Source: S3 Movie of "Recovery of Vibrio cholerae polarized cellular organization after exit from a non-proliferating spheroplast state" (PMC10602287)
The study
V. cholerae is normally a curved rod. In L-arabinose it turns into non-proliferating, cell-wall-deficient spheres (spheroplasts). The authors wash the L-arabinose away and film single cells to study cell shape and internal organization afterwards.

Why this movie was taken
It is part of the basic description of untreated spheroplasts (no antibiotic) after L-arabinose removal. Cells are derivatives of strain N16961 in M9 minimal medium at 30°C, apparently on an agarose pad. Left panel: bright-field, each image reconstructed from a focal stack. Right panel: red fluorescence at a single focal plane, from mCherry exported to the periplasm (the space between inner and outer membranes), so red reports where periplasm is. The cytoplasm is not labelled in the frames shown. One frame every 5 min, 105 frames (about 8.7 h in all); no clock or scale bar is visible, and the delay between washing and the first frame is not given.

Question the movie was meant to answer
What happens to the cell's shape, number and periplasm over time once L-arabinose is removed?

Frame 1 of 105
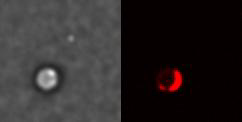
The system is a single Vibrio cholerae cell that has lost its shape-bearing wall but, judging by its retained periplasmic marker, still has a closed envelope. Normally this Gram-negative bacterium sandwiches a thin peptidoglycan mesh between its inner and outer membranes. That mesh resists turgor, the MreB-guided synthesis machinery elongates it into a rod, and the periplasmic filament protein CrvA helps give the curve. Other work links L-arabinose toxicity in this species to sugar uptake and phosphorylation through the galactose pathway, which leaves wall-deficient cells that do not divide. The experiment asks whether, once the sugar is gone, such a cell can grow, rebuild a rod and multiply, and how its compartments rearrange on the way.

At this point the cell is still a spheroplast: it is nearly a perfect sphere, as expected when membrane tension rather than a rigid wall sets shape. The exported mCherry fills a thick crescent along one flank, with a smaller patch nearby and very little signal elsewhere. The periplasm is therefore swollen on one side, where the inner membrane has probably pulled away from the outer one, and the dark, unlabelled cytoplasm is pushed toward the other. A single focal plane may miss periplasm above or below. One frame cannot show whether recovery has begun.

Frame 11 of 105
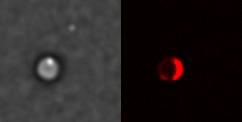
Over these roughly 50 minutes the cell holds its spheroplast state: it stays a single, nearly round body of about the same size, with no protrusion or constriction. Removing L-arabinose therefore doesn't bring an immediate return to rod growth. The cell is probably in a lag, clearing the toxic sugar metabolites and restoring envelope synthesis before new peptidoglycan can direct its shape, though none of that is visible here and an inactive cell would look similar so far.

The periplasmic mCherry stays in the same one-sided crescent, while a faint rim outlines the rest of the cell. The swollen periplasm is thus a stable compartment, and the retained marker argues against gross outer-membrane rupture. The smaller patch brightens and fades between time points without a steady trend, so I wouldn't call it remodelling. A refractile spot near the cell edge becomes more compact and shifts slightly along it; whether this is cell contents rearranging or slight rotation is unclear.

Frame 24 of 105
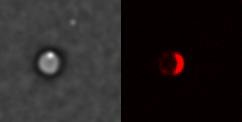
The cell is still in the spheroplast state almost two hours into filming: it neither enlarges measurably, bulges nor divides over these 65 minutes. In a similar time, healthy V. cholerae rods would probably double about once, so net growth remains blocked or too slow to see. A long recovery lag and lasting dormancy both fit. Any wall synthesis under way has not yet imposed a direction on growth.

The periplasmic mCherry keeps its broad crescent on the same flank, with the inner boundary still bowed around the cytoplasm. The two compartments therefore seem to sit at a stable mechanical and osmotic balance, with the envelope still retaining exported protein. The weak signal around the remaining rim only flickers.

The refractile spot wobbles along the edge and returns, so its earlier shift was not the start of directed movement; the crescent's fixed orientation also argues against rotation of the cell in the image plane.

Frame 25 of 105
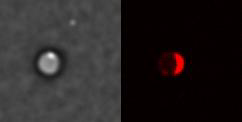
The spheroplast does not visibly change in these five minutes: it stays a single, near-round cell of the same size, with no bulge or constriction, so there is still no sign of rod growth or division two hours into filming. The interval is short compared with a bacterial doubling, so it cannot separate slow recovery from dormancy.

The periplasmic mCherry still fills the crescent on the same flank, which means the outer membrane keeps holding exported protein and the cytoplasm has not pushed back into that space. The crescent's inner edge looks slightly straighter and the refractile spot slightly softer, but both differences are within the flicker seen between earlier frames. If wall synthesis has resumed, it is probably still too little or too undirected to deform the sphere.

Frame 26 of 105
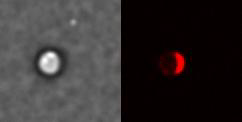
The spheroplast keeps its shape and number through these five minutes: it remains one rounded cell of about the same size, without a bulge or constriction, so rod growth and division have still not visibly resumed.

The periplasmic mCherry also keeps its crescent on the same flank, with only flicker-sized differences at its inner edge and in the faint rim. The inner membrane therefore has probably not shifted much, and the envelope still retains the exported protein.

The one possible internal change is a second refractile patch, on the side away from the crescent, beside the original spot. It could be dense cytoplasm or membrane material rearranging within a cell that lacks a rod's long axis. However, the whole bright-field image, background included, brightened at the same time, so a change in focus reconstruction or contrast could also reveal it. Unless the patch persists, I wouldn't take it as a sign of recovery.

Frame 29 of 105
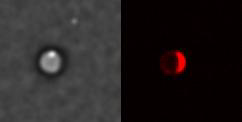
The cell remains a quiescent-looking spheroplast almost two and a half hours into filming: over these 15 minutes it stays single, rounded and about the same size, with no bulge or constriction. Any wall repair is still too little or too undirected to deform it, and slow recovery and dormancy remain equally possible.

The second refractile patch did not persist. Within five minutes only one broad spot was left, which then became compact near one end of the periplasmic crescent. Dense material may have moved and coalesced inside the cell, but the bright-field background darkened over the same period, so focus or contrast could explain much of this. It gives no evidence of recovery.

The mCherry crescent keeps its flank and thickness while the spot varies, so whatever alters the spot does not visibly disturb the boundary between cytoplasm and swollen periplasm. The outer membrane still retains the exported protein.

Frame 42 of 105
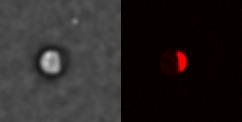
The spheroplast now slowly reshapes its two compartments and begins to enlarge, though it still doesn't grow as a rod or divide. Over these 65 minutes, to nearly three and a half hours of filming, the whole outline gains roughly 6% in area, nearly all of it in the last half hour or so, and the refractile body, probably mostly cytoplasm, gains about as much while flattening on the pocket's flank. The periplasmic mCherry pocket changes from a crescent curved around the cytoplasm to a D-shaped cap, slightly shorter along the cell edge and thicker in the middle, without gaining area.

The trend is small but persists, which weakens my earlier view of a stable balance between compartments. Simple swelling of the periplasm or shrinkage of the cytoplasm would not fit an unchanged pocket beside a growing body. More likely, the cytoplasm and its inner membrane are starting to expand and to advance along the pocket's edges, so the facing membrane loses its outward bow; slight tilting could mimic part of this.

The faint rim also dims. Marker may be draining into the pocket, but bleaching or focus could explain it, because the saturated cap would hide a similar loss. The refractile patches keep varying without a clear direction.

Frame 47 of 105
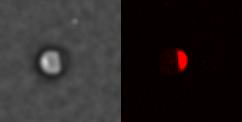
The spheroplast keeps enlarging very slowly through these 25 minutes, to nearly four hours of filming: its outline gains a further few percent in area while it stays one rounded cell with no outgrowth or constriction. The periplasmic mCherry remains a D-shaped cap, and the refractile, probably cytoplasmic, body keeps its flat face against it. The cap's area doesn't change, so the gain lies in the cytoplasm and not in the pocket. A continuous influx of water into the periplasm is therefore unlikely; the cytoplasm is probably adding membrane and volume while the pocket holds a fixed content.

The faint signal around the cytoplasm shows no clear further loss, so these frames give no added support for marker draining into the pocket. Inside the refractile body, bright patches spread around the edge and later concentrate opposite the cap, again without a sustained direction. The slow, continuing enlargement favours recovery over dormancy, but it is small enough that I wouldn't yet call it settled.

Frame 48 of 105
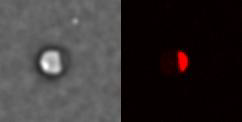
The spheroplast keeps its two-compartment arrangement through these five minutes: it stays a single cell of the same size, with no outgrowth or constriction almost four hours into filming. The periplasmic mCherry cap keeps its D shape, shifting outward by no more than earlier frame-to-frame jitter, so the inner membrane has probably not moved and the outer membrane still retains the exported protein.

Beyond the flat face of the refractile body, a dim crescent bounded by a darker outline occupies roughly the same place as the mCherry cap. This supports reading the refractile body as dense cytoplasm and the cap as dilute, fluid-filled periplasm under a still-closed outer membrane, although the outline could partly be a diffraction halo.

The bright patch opposite the cap slides slightly along the cell edge, but the whole bright-field image brightens too, and such patches have wandered before. It gives no evidence of recovery or of further collapse.

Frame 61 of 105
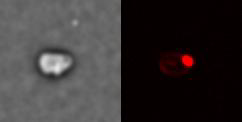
The spheroplast's recovery speeds up: over these 65 minutes, to five hours of filming, the cytoplasm engulfs the swollen periplasm from its sides and the cell stops being a sphere. The refractile body's flat face first becomes concave, then its edges extend around the mCherry pocket until they nearly ring it as a dark hole at about 4.6-4.7 h. Up to then the pocket only changes shape, from a D to an oval to a near-circle, at almost constant area. It then loses about 30% of that area by five hours as cytoplasm moves in, while the cell lengthens toward that side and its outline becomes lobed and notched.

The directional, sustained change makes dormancy unlikely and fits resumed growth. Much of it is redistribution, however: the refractile body gains about 30% in area while the whole outline gains under 10%, so most of its new space comes from the pocket. The inner membrane is probably gaining area and closing back against the outer membrane, while patchy new wall may hold the non-spherical shape; neither is labelled.

A faint mCherry outline around the cytoplasm strengthens late, so marker may be returning to the thin periplasm or being newly exported, though focus or display scaling could contribute. The cell remains single and not yet rod-shaped.

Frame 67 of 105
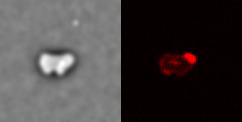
The recovering cell now grows as a lobed body rather than a smooth rod. Over these 30 minutes, to five and a half hours of filming, the notch on one long side deepens and the opposite side turns concave, giving a butterfly outline with slight further lengthening. A fluid, tension-bound sphere would not hold such corners, so new wall is probably constraining growth in patches. The paired indentations could also be an early division furrow, but no septum or separation is visible.

The mCherry pocket keeps shrinking, narrowing from a near-circle to an oblong pressed into one lobe's outer corner, as cytoplasm probably fills the space. Meanwhile the outline around the cytoplasm and a streak across its middle brighten steadily. This strengthens the idea that marker is returning to the thin periplasm, or being newly exported, although focus may contribute. The central streak probably marks envelope folded inward between lobes; periplasm above or below the cytoplasm could look similar.

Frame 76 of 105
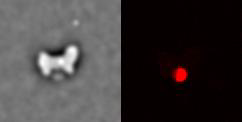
The recovering cell relocates its swollen periplasm while its cytoplasm grows outward as separate lobes. Over these 45 minutes, to 6.25 hours of filming, the old mCherry pocket first thins slowly against its lobe while the outline around the cytoplasm goes on brightening. Then, about six hours in, a compact mCherry focus appears in the notch on the opposite long side. In its first five minutes the old pocket loses roughly half its signal and the outline doesn't change; over the next ten to fifteen the outline also falls to about a third, as the focus grows to the projected size the old pocket had before it shrank. The focus matches a dim, round bleb in bright-field between two lobes.

The order suggests that marker first spread from the shrinking pocket into the thin periplasm and then ran through it into the bleb, the pocket emptying before the rim. As cytoplasm filled the old pocket, outer membrane probably lifted away across the concave notch, where the wall and inner membrane could not follow. New export could contribute, and display scaling could exaggerate the rim's dimming because the bleb is saturated.

The lobe beside the old pocket lengthens, giving a four-cornered body. This favours multidirectional growth over a simple division furrow, and no separation is visible.

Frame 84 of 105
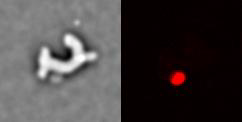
The recovering cell now extends rod-like arms while its swollen periplasm stays in the bleb. Over these 40 minutes, to 6.9 hours of filming, the lobe beside the old pocket lengthens steadily into a curved arm, its lower neighbour becomes a thin outward projection, and the bridge to the opposite end lengthens and bows. The fairly even width of the main arm and bridge suggests that wall synthesis now favours elongation over swelling, probably through the MreB machinery. Faster growth on the bridge's bleb side could bow it and swing the thin arm outward; CrvA or pad friction could also contribute. The far end grows much less. The arms still join, without visible division.

The mCherry bleb stays compact beside the bridge although the notch there flattens and becomes convex. Spanning a concavity therefore no longer explains its persistence. It may be a stable outer-membrane bulge or a nearly detached vesicle; any connecting neck is unresolved.

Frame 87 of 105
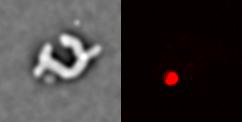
The recovering cell keeps elongating as a connected, branched body, and over these 15 minutes, to nearly 7.2 hours of filming, growth also becomes clearer at the far end. The bridge lengthens and bends sharply, the thin arm extends and swings farther outward, and the far end's two lobes lengthen modestly while tilting. Arms of fairly even width growing from fixed branch points suggest cylindrical wall synthesis in several directions, so rod-like growth has returned before a single cell axis. The bridge may bend through uneven wall insertion, or buckle because friction with the pad resists its branched ends; the tilting of both ends fits either. No constriction or separation is visible.

The bleb, still bright with periplasmic mCherry, moves with the far end and stays beside its lower lobe. This favours a continuing attachment over a freely drifting vesicle, although adhesion or pushing could also carry it. Its rounder bright-field outline suggests a pressurised or tense membrane compartment, with no sign that its contents are being reabsorbed.

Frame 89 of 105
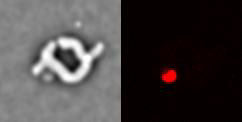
The recovering cell keeps elongating, and its own arms now curl toward each other until the body nearly forms a ring. Over these 10 minutes, to about 7.3 hours of filming, the bridge lengthens modestly, while the main curved arm's tip and the far end's inner lobe close most of the gap between them, mainly in the last five minutes. The main arm also swings so that its end points toward that lobe. Continued wall insertion along a bent bridge, with the pad resisting the spread of its ends, probably drives this. A narrow darker gap still separates the tips, so this looks like meeting of two walled poles rather than fusion. No constriction or separation is visible.

The periplasmic mCherry stays in the bleb, which keeps its place beside the far end's lower lobe and so again favours attachment. Its rounded fluorescent outline becomes slightly oblong and notched in the last frame only, possibly through deformation or a focus change; I wouldn't yet call it budding or leakage.

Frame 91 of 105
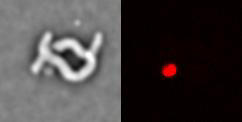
The recovering cell's own arms stop closing the ring and slide past each other, showing that the two tips met as separate walled poles and did not fuse. During the first five minutes, to about 7.4 hours of filming, the tips stay almost touching while the thin arm swings upward. In the next five, the main arm's tip slips inside the far end's inner arm, which now projects well beyond it, and the bridge takes on an S-bend.

This jump is too abrupt for wall growth alone. Continued elongation probably loaded the bent, elastic body against its own tips and the pad until it slipped, releasing strain. The arms keep their smooth, rod-like width through the bending, consistent with a load-bearing wall. The main arm looks slightly narrower beside its bright branch point, but I wouldn't yet call that a division site.

The periplasmic mCherry bleb stays beside the far end's lower arm; its notch softens, so there is no support for budding or leakage.

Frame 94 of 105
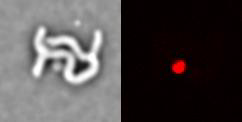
The recovering cell keeps elongating in its jammed posture, and the bridge takes up the added length by folding. Over these 15 minutes, to 7.75 hours of filming, the S-bend sharpens steadily into a tight double bend, bringing part of the bridge almost against the main arm. The main arm also lengthens, with its tip lodged beside the far end's junction, while the two branch points spread apart. It therefore probably pushes like a strut, and the longer bridge bends under pad friction, though uneven wall insertion could also contribute. The change is gradual, unlike the earlier slip, which fits growth-driven bending of a walled body. The far end's arms lengthen too. The narrowing beside the bright branch point remains slight, with no visible separation.

The mCherry bleb leaves the lower arm's side and settles in the hollow below the bridge. It is therefore unlikely to be anchored to that arm, as I suggested earlier; a tether to the bridge, or a loose vesicle carried along, fits better. Its retained mCherry shows the membrane still hasn't burst.

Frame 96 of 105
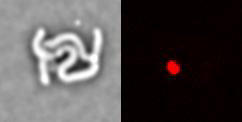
The recovering cell keeps folding as it elongates, and may be starting to divide where the bridge meets the far end. Over these 10 minutes, to about 7.9 hours of filming, the bridge tightens into two stacked hairpins and the main arm arches higher, as expected if both lengthen between jammed ends. The far end's lower arm swings inward, mostly in the first five minutes, probably pushed by this strain.

The bridge beside the far-end junction also becomes dim and narrow, and by the last frame the folded part seems to end in a rounded tip there. An FtsZ-driven constriction could produce this and act as a hinge, but bending out of focus or haloes between close arms could look similar. The bright branch point is now pinched on its bridge side as well. No piece has clearly separated.

The mCherry bleb shifts toward the lower arm, probably pushed by the advancing fold. Its slightly oblong outline turns but barely changes in proportions, so there is little sign of squeezing. Its bright-field outline fades, but the retained marker argues against rupture.

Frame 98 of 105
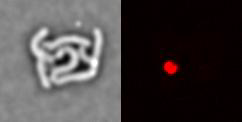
The recovering cell now divides: its main arm splits partway along, giving the first clear new rod, about 8.1 hours into filming. In the first five minutes the arch sharpens into a kink near the bright branch point. In the next five, the outer segment straightens and its new rounded pole slides past the stub left on the branch point. Division was probably driven by FtsZ and septal wall synthesis, with stored bending strain snapping the nearly cut poles apart. Both pieces keep their contrast, which argues against breakage and lysis. The cut lies along the arm, so the pinch I noted at the branch point was not this division site.

The bridge keeps folding, its lower hairpin pushing against the far end's lower arm, which tilts. Its rounded end at the far-end junction persists, strengthening the case for a second division there, though separation is unresolved.

The mCherry bleb stays compact beside the lower arm as the fold reaches it. Its outline changes too little to show whether it is being squeezed, and it still retains its marker.

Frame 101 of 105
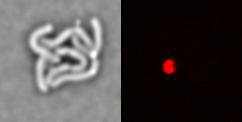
The recovering cell is now breaking up into several walled bodies, and division recurs along its length. Over these 15 minutes, to about 8.3 hours of filming, the bridge's end slides over the far-end stub and the two rounded tips come to overlap side by side. That settles the suspected second division, leaving at least three bodies: the released rod, the branched far end, and the folded bridge with its bright branch point.

The released rod slides along its sister stub and then kinks sharply near its middle, where a dim line appears. The bridge also develops a dim narrowing in its lower limb, its neck beside the bright branch point dims, and its lower turn sharpens from a smooth curve to a corner. These are probably further FtsZ-driven septa acting as weak hinges under growth strain, but only the kinking is certain; no new pole is resolved.

The mCherry bleb lies between the fold and the far end's lower arm and becomes at most slightly more oblong, so any squeezing is mild. It still isn't burst or reabsorbed.

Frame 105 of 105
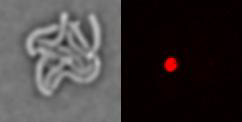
The recovering lineage keeps multiplying by cutting branched bodies into rods, reaching at least five bodies by about 8.7 hours of filming. Between five and ten minutes into this interval, the released rod snaps in two at its kink and the half nearer the far end swings its new pole outward. This confirms the suspected septum there. In the last ten minutes the far end's upper arm also comes free, its rounded end jutting past the branched remainder. The slow bending followed by abrupt pivoting fits FtsZ-driven division finishing under stored growth strain.

The folded bridge curves inward and closes its inner gap, and it is probably divided too. Its lower turn opens into two tips lying side by side, and beside the bright branch point the dimmed neck narrows until the bridge ends in a rounded tip set off from it. Its lower limb also kinks at the earlier narrowing. Crowding and a dimmer last frame leave these cuts, and so the exact count, unresolved.

The mCherry bleb stays compact with little change in size or outline, while the rods show no swollen periplasm. Recovery therefore seems to leave most visible old marker in a bleb rather than reabsorb it, though weak signal in the rods could be missed. The bright branch point shows that shape repair is incomplete.

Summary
A wall-deficient *V. cholerae* cell regained rod-like growth and division after L-arabinose removal, passing through a branched intermediate. For about three hours the spheroplast kept its size, single and round, with mCherry-marked periplasm swollen on one flank. It then began to enlarge by a few percent while the pocket went from crescent to D-shaped cap at constant area. Between 3.9 and 5 h the cytoplasm extended around the pocket until it nearly ringed it (about 4.6 h), then moved into it, and the sphere became lobed. By 5.5 h it held a butterfly outline, probably because new peptidoglycan resisted turgor in patches. Around 6 h the old pocket emptied, then the thin rim, as a compact mCherry bleb grew in a notch. From then to 7.3 h, lobes lengthened into arms and the cell's projected area doubled in about 65 min, as expected if MreB-guided cylindrical synthesis had resumed. The connected body bent, slipped and folded on itself. Divisions, probably FtsZ-driven, released the first clear rod at about 8.1 h and left at least five bodies by 8.7 h, some still folded or branched.

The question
The movie answers clearly for this one cell. Shape goes from sphere (frames 1–48) to lobed body (61–67), branched body with rod-like arms (84–96) and finally rods plus irregular remnants (98–105). Number stays at one until the divisions of frames 96–101, then reaches at least five; crowding prevents an exact count. Periplasm begins as a one-sided swollen compartment (1–48), is engulfed and then shrinks as cytoplasm expands (48–67), and its visible marker ends in a bleb beside the growing cells (73–105). The answer is partial for normal periplasm in the new rods, whose signal is too weak to judge. It cannot show how often spheroplasts recover, or how wall synthesis restarts.

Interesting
First, old periplasm seems to be set aside in a bleb rather than reabsorbed. Two other cells filmed in this study, with labelled cytoplasm, also enclose or fill their pocket and then show mCherry in outside blebs, so this is not peculiar to one cell. It could discard excess outer membrane. I am confident that the marker stays there, but unsure whether the bleb is attached or whether new mCherry is exported. Bleaching the bleb and following recovery, with an outer-membrane dye, would test both.

Second, rod-like elongation returned before a single axis, so width control may recover before polarity. Another cell of the study, described as recovering without engulfment, also branches, so engulfing a pocket isn't needed for branching. In *B. subtilis*, rods emerge locally from bulges on round cells with oriented MreB motion, then thin [PMC5854468]; several such sites could explain the arms here, which is a guess. Fluorescent D-amino acids with labelled MreB and pole markers could test it; chromosome labelling could show whether each arm receives DNA.

Third, bent bodies slipped or snapped abruptly, and division sites first appeared as kinks. Growth may store elastic strain that helps finish separation, or septa may simply be weak hinges. I am moderately sure of the strain, less of its role. FtsZ imaging in softer pads or microchannels would help separate these.

